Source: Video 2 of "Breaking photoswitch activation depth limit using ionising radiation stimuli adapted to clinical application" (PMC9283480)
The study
The authors made GdAzo, an azobenzene photoswitch joined to a gadolinium chelate, and test whether ionising radiation used in radiotherapy can switch it from its cis to its trans form, and how cultured cancer cells respond.

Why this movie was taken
It is one of three films comparing human pancreatic cancer cells (PANC-1) given gamma rays (2 Gy) alone, cis-GdAzo (850 µM) alone, or both. Which one this is remains unsure: the caption for Video 2 says cis-GdAzo without irradiation, but the frames are labelled "Before irradiation" and "After irradiation". The labels would fit gamma rays alone or the combination. Live confocal imaging, single panel: transmitted light (grey) overlaid with propidium iodide (1 µM, red), which marks cells with permeabilised membranes. Eight frames; the first is before irradiation, then images every 5 min up to 30 min after. Scale bar 125 µm.

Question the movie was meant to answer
Do the number of propidium iodide-positive cells and the appearance of the cells change over 30 min under this treatment, and if so how?

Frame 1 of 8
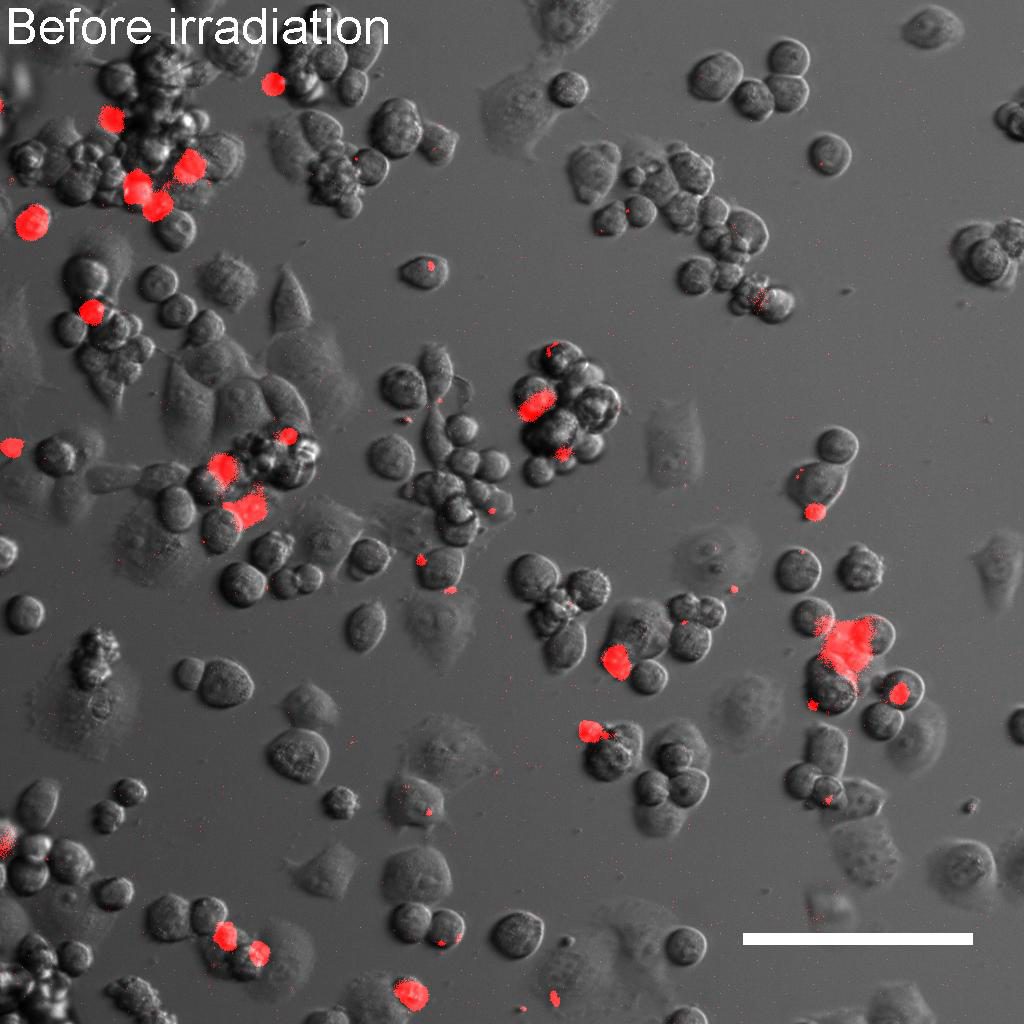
These PANC-1 cells are adherent pancreatic carcinoma cells that normally spread on the dish through integrin contacts and an actin cortex, while an intact plasma membrane keeps ions, water and polar molecules in balance. Propidium iodide tests that barrier: the charged dye stays out of intact cells, but enters permeabilised ones and brightens on binding nucleic acid. The experiment asks whether the treatment breaches more membranes within 30 min. Gamma rays at 2 Gy mainly damage DNA, a slow killer: gamma-irradiated glioma stem-like cells died only after about four days, even at 5-10 Gy [PMC3130665]. A fast membrane effect would need the photoswitch in its trans form. The combination film of this set carries arrows that this one lacks, so this is most likely one of the two controls, and by file number cis-GdAzo alone. The companion gamma-only film bears the same style of label, so the label does not prove irradiation.

Before treatment the population is already mixed. Some cells lie thin and well spread, but many are rounded, singly or in clumps, probably because they are loosely attached, recently plated or stressed; a few could be in mitosis. Several clumps include knobbly, granular cells that look blebbed or degenerating. Roughly twenty cell-sized bodies are propidium iodide-positive, mostly in or beside clumps, and smaller positive specks are probably debris or nuclear fragments. Most cells, including most rounded ones, exclude the dye, so rounding here does not mean membrane failure. This pre-existing death is the baseline against which new uptake must be judged.

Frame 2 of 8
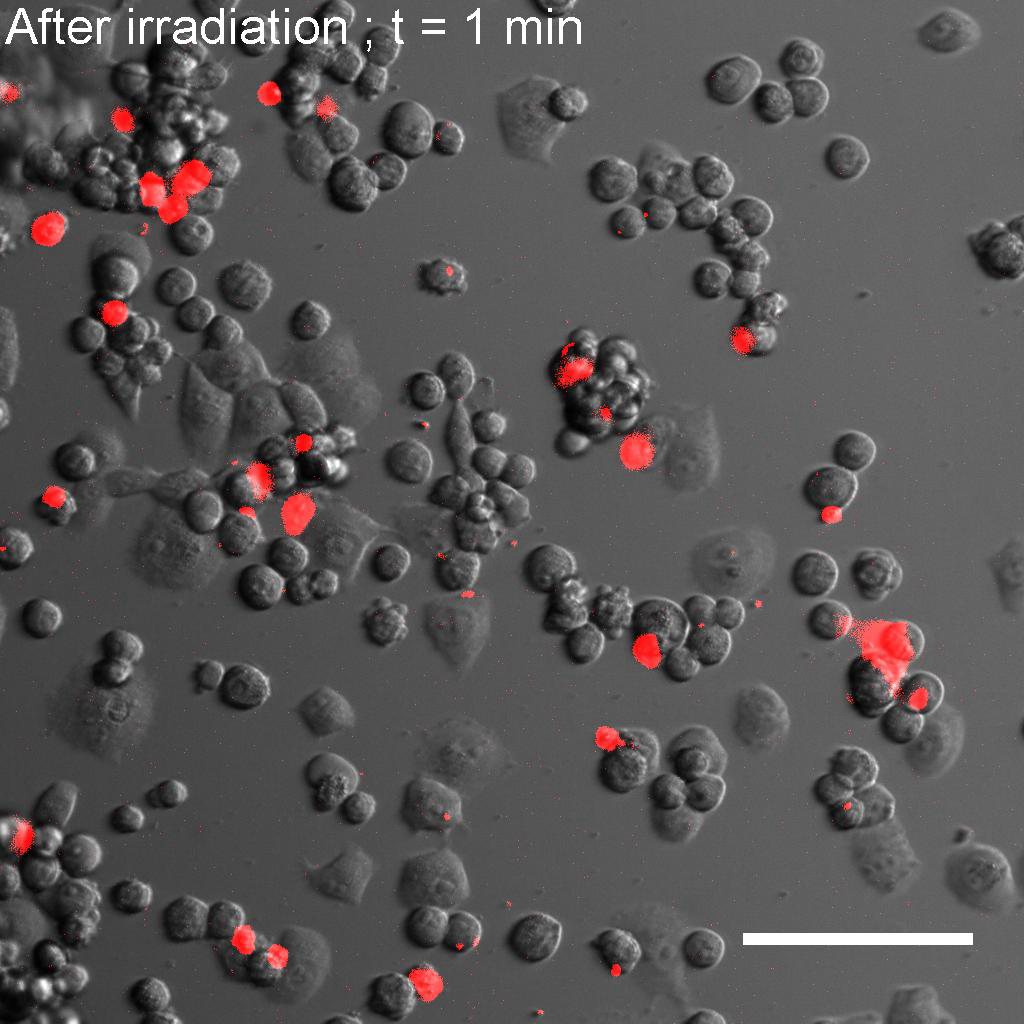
Between the baseline and the first later image, some still-attached PANC-1 cells have pulled in and rounded up, but propidium iodide-positive bodies have hardly increased, from about 21 to 23, so there is no general membrane breach. A pointed cell beside the spread patch is now a ball, and a teardrop-shaped cell and an oval one have become knobbly. All three keep most of the dye out; the teardrop cell's small positive spot was there before. Loss of adhesion with actomyosin contraction probably drives the rounding, and pressure pushing membrane off the cortex would raise blebs. In one granular cell of the lower left half, the cytoplasm has drawn to one side and left a broad, clear, dye-free blister, a larger detachment than an ordinary bleb. Blebbing is not one-way: a knobbly body in an upper clump has given way to a smooth, round cell, by recovery or displacement.

A positive cell now sits beside the dense central clump, and another lies at the tail of the upper-right chain, where there were only faint specks; each is either new uptake or a loose cell that drifted or turned into view. Many spread cells keep their shape. "t = 1 min" excludes the unknown gap for treatment and handling, so cooling or movement could also cause rounding.

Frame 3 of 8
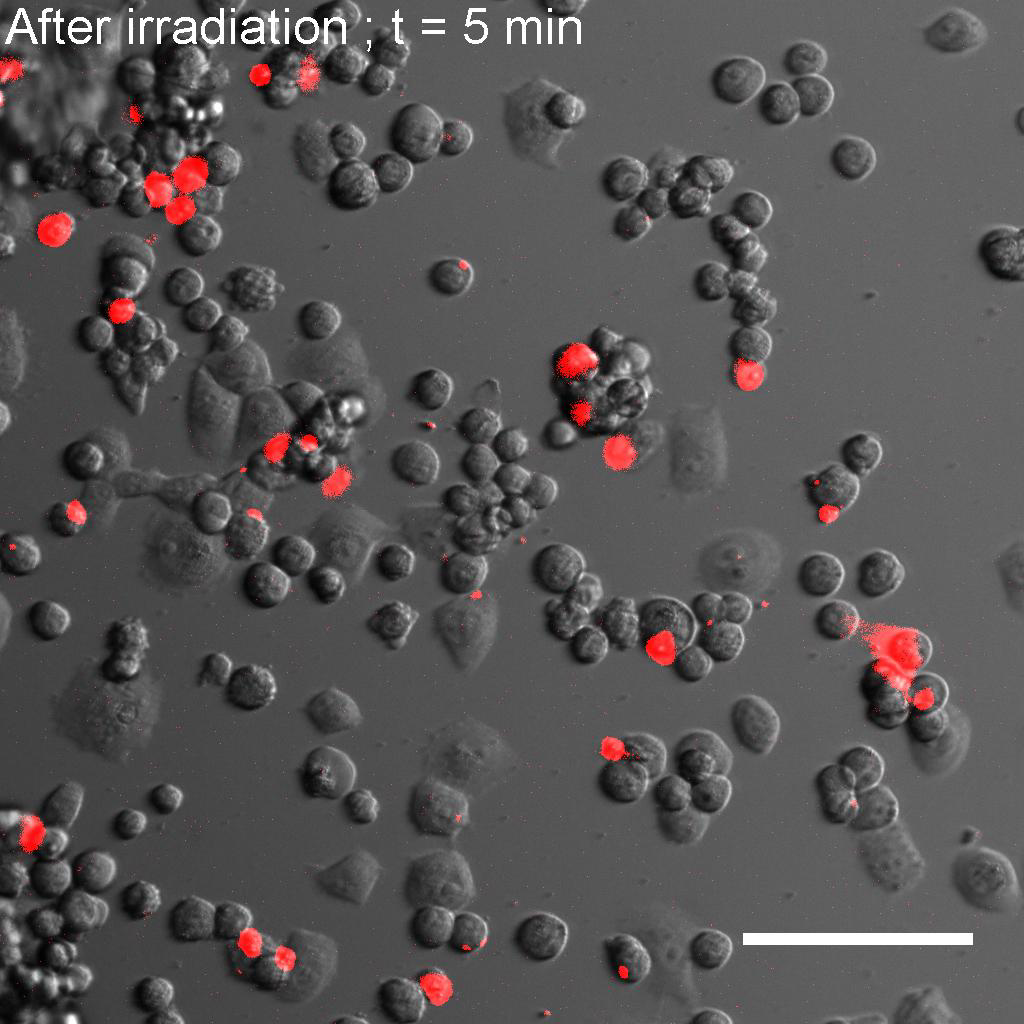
The PANC-1 cells are remodelling their surfaces in both directions, while the membrane barrier still mostly holds. The former teardrop cell, knobbly at 1 min, is now a smooth ball, and a lobed cell near the large positive patch has smoothed too. Meanwhile a smooth round cell above the spread patch has become knobbly, and others have roughened, all without filling with propidium iodide. That favours reversible blebbing over degeneration: in other cells a bleb grows for 10-30 s, then cortical actin rebuilds under it and is drawn back over 1-2 min, probably by myosin [PMC4632591]. A cell that stays knobbly across these widely spaced frames is therefore probably making new blebs.

Contraction also continues. The spindle cell at the top of the central group of round cells has shortened into a ball, and the rounded neighbour at its tip now sits against it, probably drawn in as the spindle let go, so adhesions are giving way before any leak. The thin, empty membrane ring beside them was there before treatment, so it is not a remnant of this retraction.

Positive cells remain near baseline. Two signals in the dense clump have grown, but its cells have shifted, so new uptake is uncertain. Cooling or handling could still contribute.

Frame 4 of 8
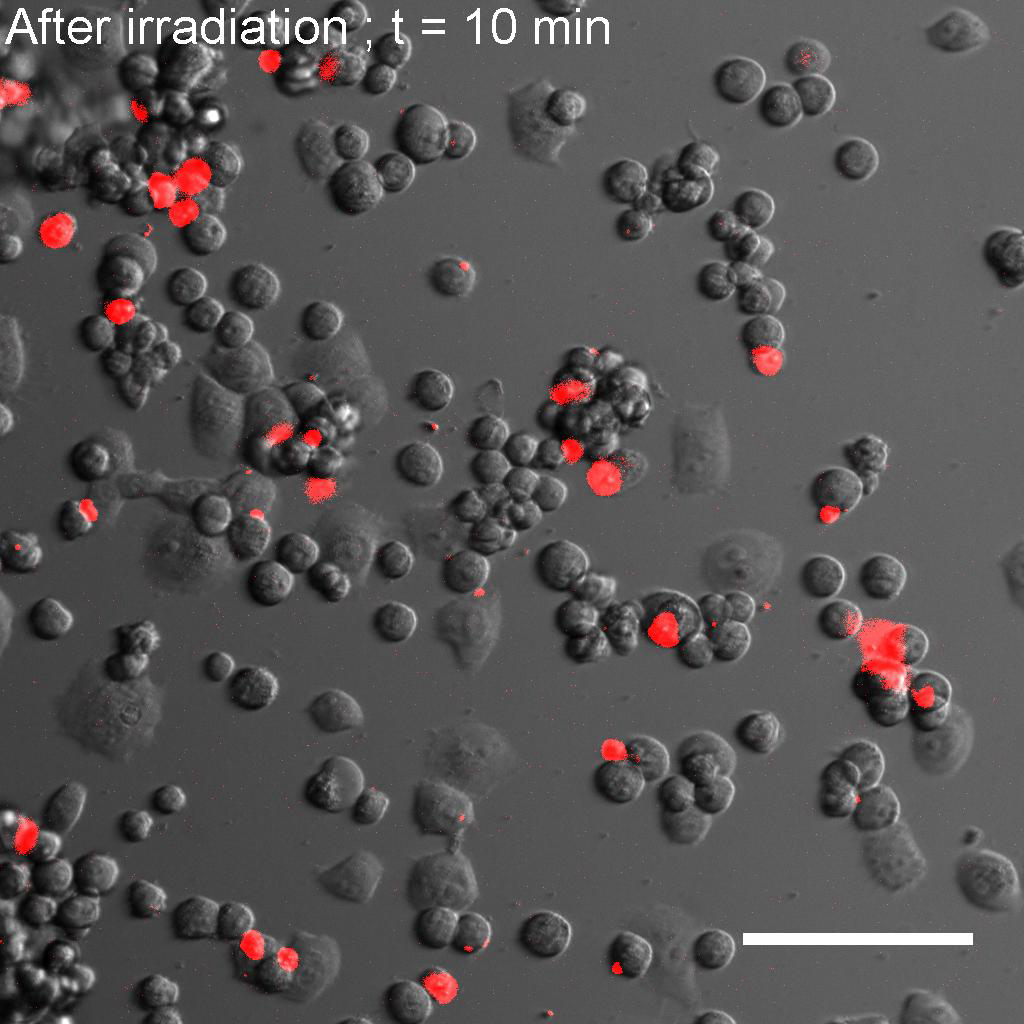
The PANC-1 cells are still cycling between blebbed and smooth surfaces, with no broad loss of the membrane barrier. The knobbly cell above the spread patch, smooth at 1 min and blebbed at 5, is smooth again, and a rough cell below the central cluster has also become a ball. Meanwhile, the upper cell of a small group to the right has turned knobbly. Recovery within five minutes without dye filling strengthens the case for bleb retraction by a working actomyosin cortex, rather than one-way degeneration.

Contraction continues elsewhere: an oval cell in the lower right half has drawn into a smaller ball, probably by releasing its adhesions.

Propidium iodide-positive cells stay near baseline. One round cell in the upper-right quartet now shows a faint, speckled internal signal, possibly the start of a slow leak; later brightening would test this. In the dense central clump, positive bodies have shifted with their neighbours, so their rearrangement is not evidence of new death.

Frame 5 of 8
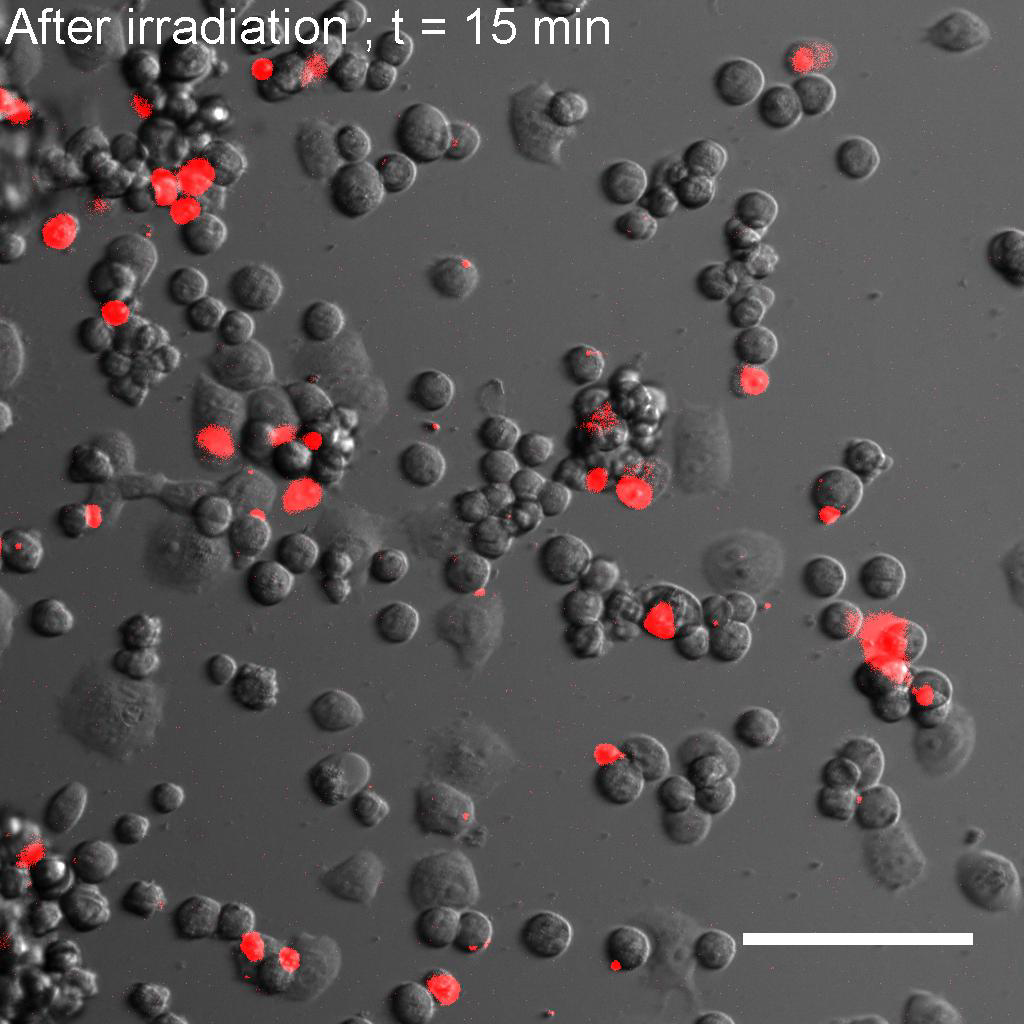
A few PANC-1 cells may now be losing their membrane barrier, while most still change shape behind a sealed one. The upper-right quartet cell that showed faint specks at 10 min now has a bright, compact propidium iodide spot beside a speckled area. That supports the suspected leak, although a positive fragment settling on it is not excluded. A large new signal also lies over the edge of a spread cell in the central-left cluster, either its own nucleus filling or a loose dead cell that drifted in.

Surface activity continues in both directions. A round cell in the lower left, roughening since the first minutes, has become heavily knobbly, while a rough cell right of the lower central group has smoothed, both without filling. The cell that ballooned a clear blister by 1 min still carries it beside granular cytoplasm and still excludes the dye. Its membrane has probably detached from the cortex over a wide, fluid-filled area without being drawn back, unlike the small blebs elsewhere. In electrically permeabilised cells, such blisters mark swelling that can end in rupture [PMC3720895]. In the dense central clump, positive bodies have moved or become diffuse, so cell movement or focus could explain those changes.

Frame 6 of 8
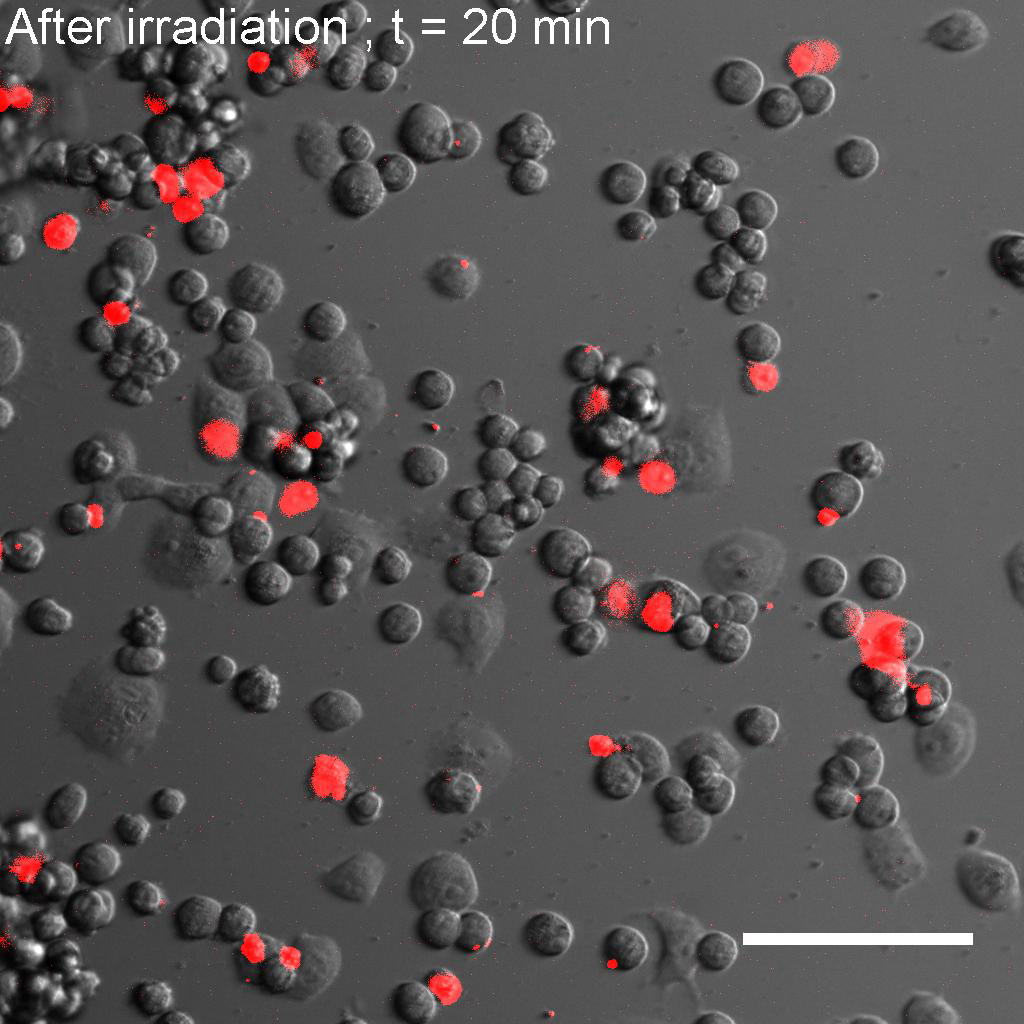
Individual PANC-1 cells are now crossing from surface disturbance to membrane failure. The cell that had carried a broad, clear blister since 1 min has lost it and become a ragged body filled with propidium iodide. Probably the fluid-filled membrane ruptured or resealed poorly, letting dye reach nucleic acids within five minutes; this was not reversible blebbing. In electrically permeabilised cells, rupture after swelling likewise brings massive dye uptake [PMC3720895]. The suspected leaking cell in the upper-right quartet is now strongly positive through most of its body, its positive area about doubled in five minutes, supporting progressive permeabilisation over a settled fragment. A granular, knobbly cell in the lower central cluster also shows new, diffuse signal, probably an early stage of filling.

Two spread cells, one near the top and one beside the lower flat patch, have contracted into knobbly balls while mostly excluding dye, so adhesion loss still precedes any leak. Most cells remain sealed: death is scattered and asynchronous, and this film alone cannot assign its cause.

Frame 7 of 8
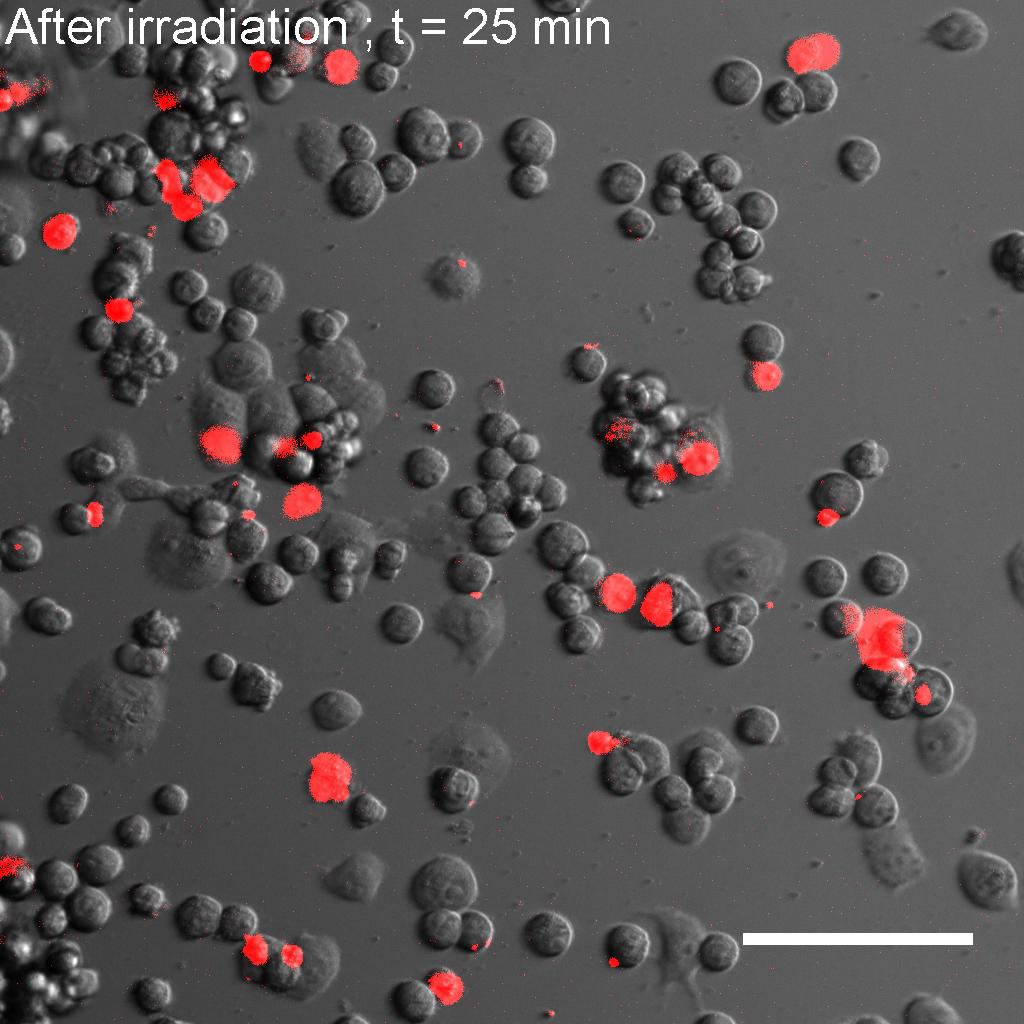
PANC-1 membrane failure continues one cell at a time. The granular cell in the lower central cluster, faint and diffuse at 20 min, is now a bright, rounder, filled body, so it was indeed leaking. The failing upper-right quartet cell has filled further. Near the top edge, a rounded cell that excluded propidium iodide now appears strongly positive. If it is the same cell, its barrier collapsed within five minutes, although a loose dead cell could have replaced it.

Most cells remain sealed and contractile. A knobbly cell near the top and one beside the lower flat patch have smoothed without filling, while a round cell above the central-left cluster and a quartet member have become lobed or knobbly. An elongated cell beside that cluster has pulled in its body.

The dense clump and its positive bodies have shifted toward the adjoining spread cell, now narrower. Contraction may have pulled them together, but drift is possible; this movement is not new death.

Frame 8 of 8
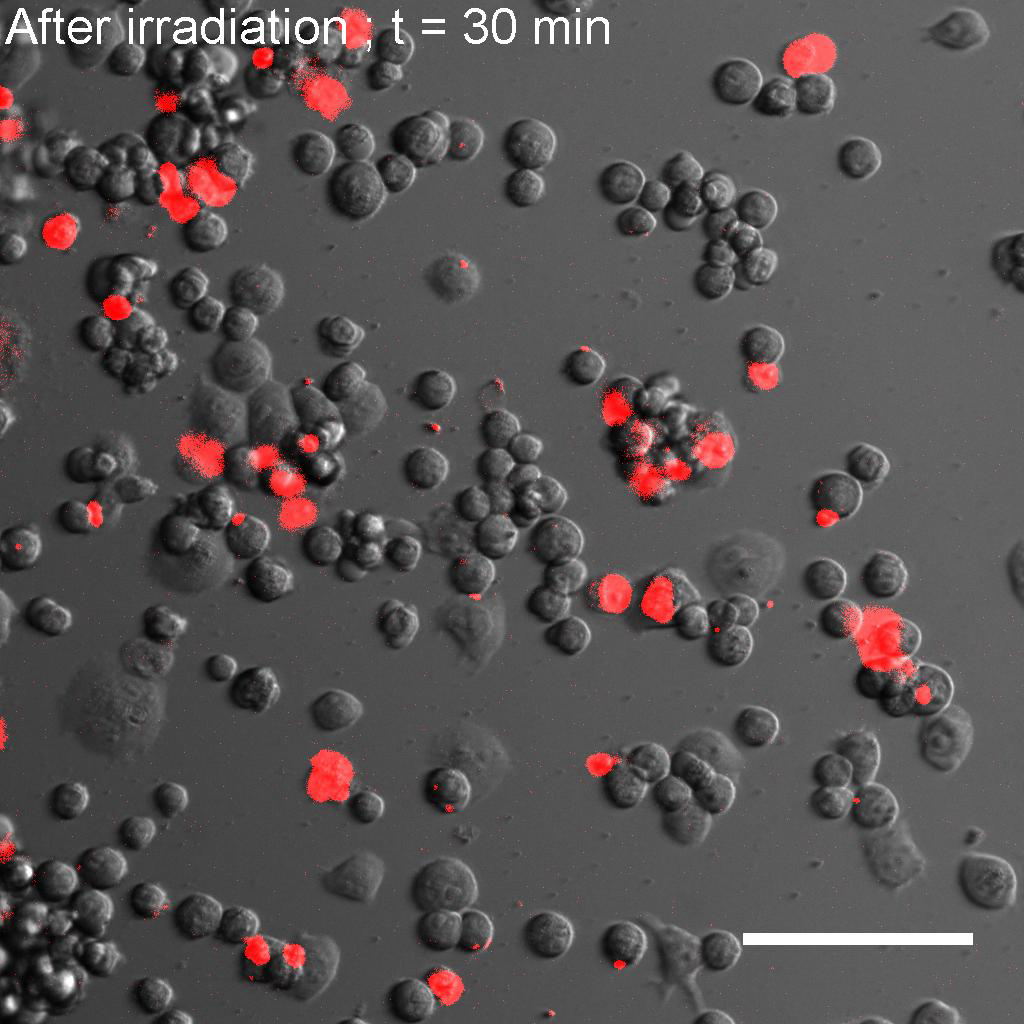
The PANC-1 cells end with adhesion loss more widespread than membrane failure, though positive bodies now outnumber the baseline, at about 29 against 21, and their total area has nearly doubled, with the largest rise of the film in these last five minutes. Much of that rise comes from moving clusters. In the dense central clump, strong propidium iodide signals appear at its upper-left and lower edges, where there was little before, and another shows beside refractile bodies in the central-left cluster. Some are probably newly leaking cells, but both clusters rearranged, so hidden dead cells may have turned into view. At the left edge, a large cell that stood smooth and dye-free through 25 min is now ragged and faintly speckled with dye, so it has probably failed in place, although only part of it is in view.

Near the top, a second large positive cell has appeared, and the first has apparently moved away from its place of 5 min ago. Loose dead cells shifting about are therefore as likely there as new leaks.

Dye-excluding cells still contract: a spread cell near the top is now a ball, and the flat cell among the central round cells has mostly drawn in. Surfaces still switch both ways. Most cells remain sealed at 30 min, but this film alone cannot assign the cause.

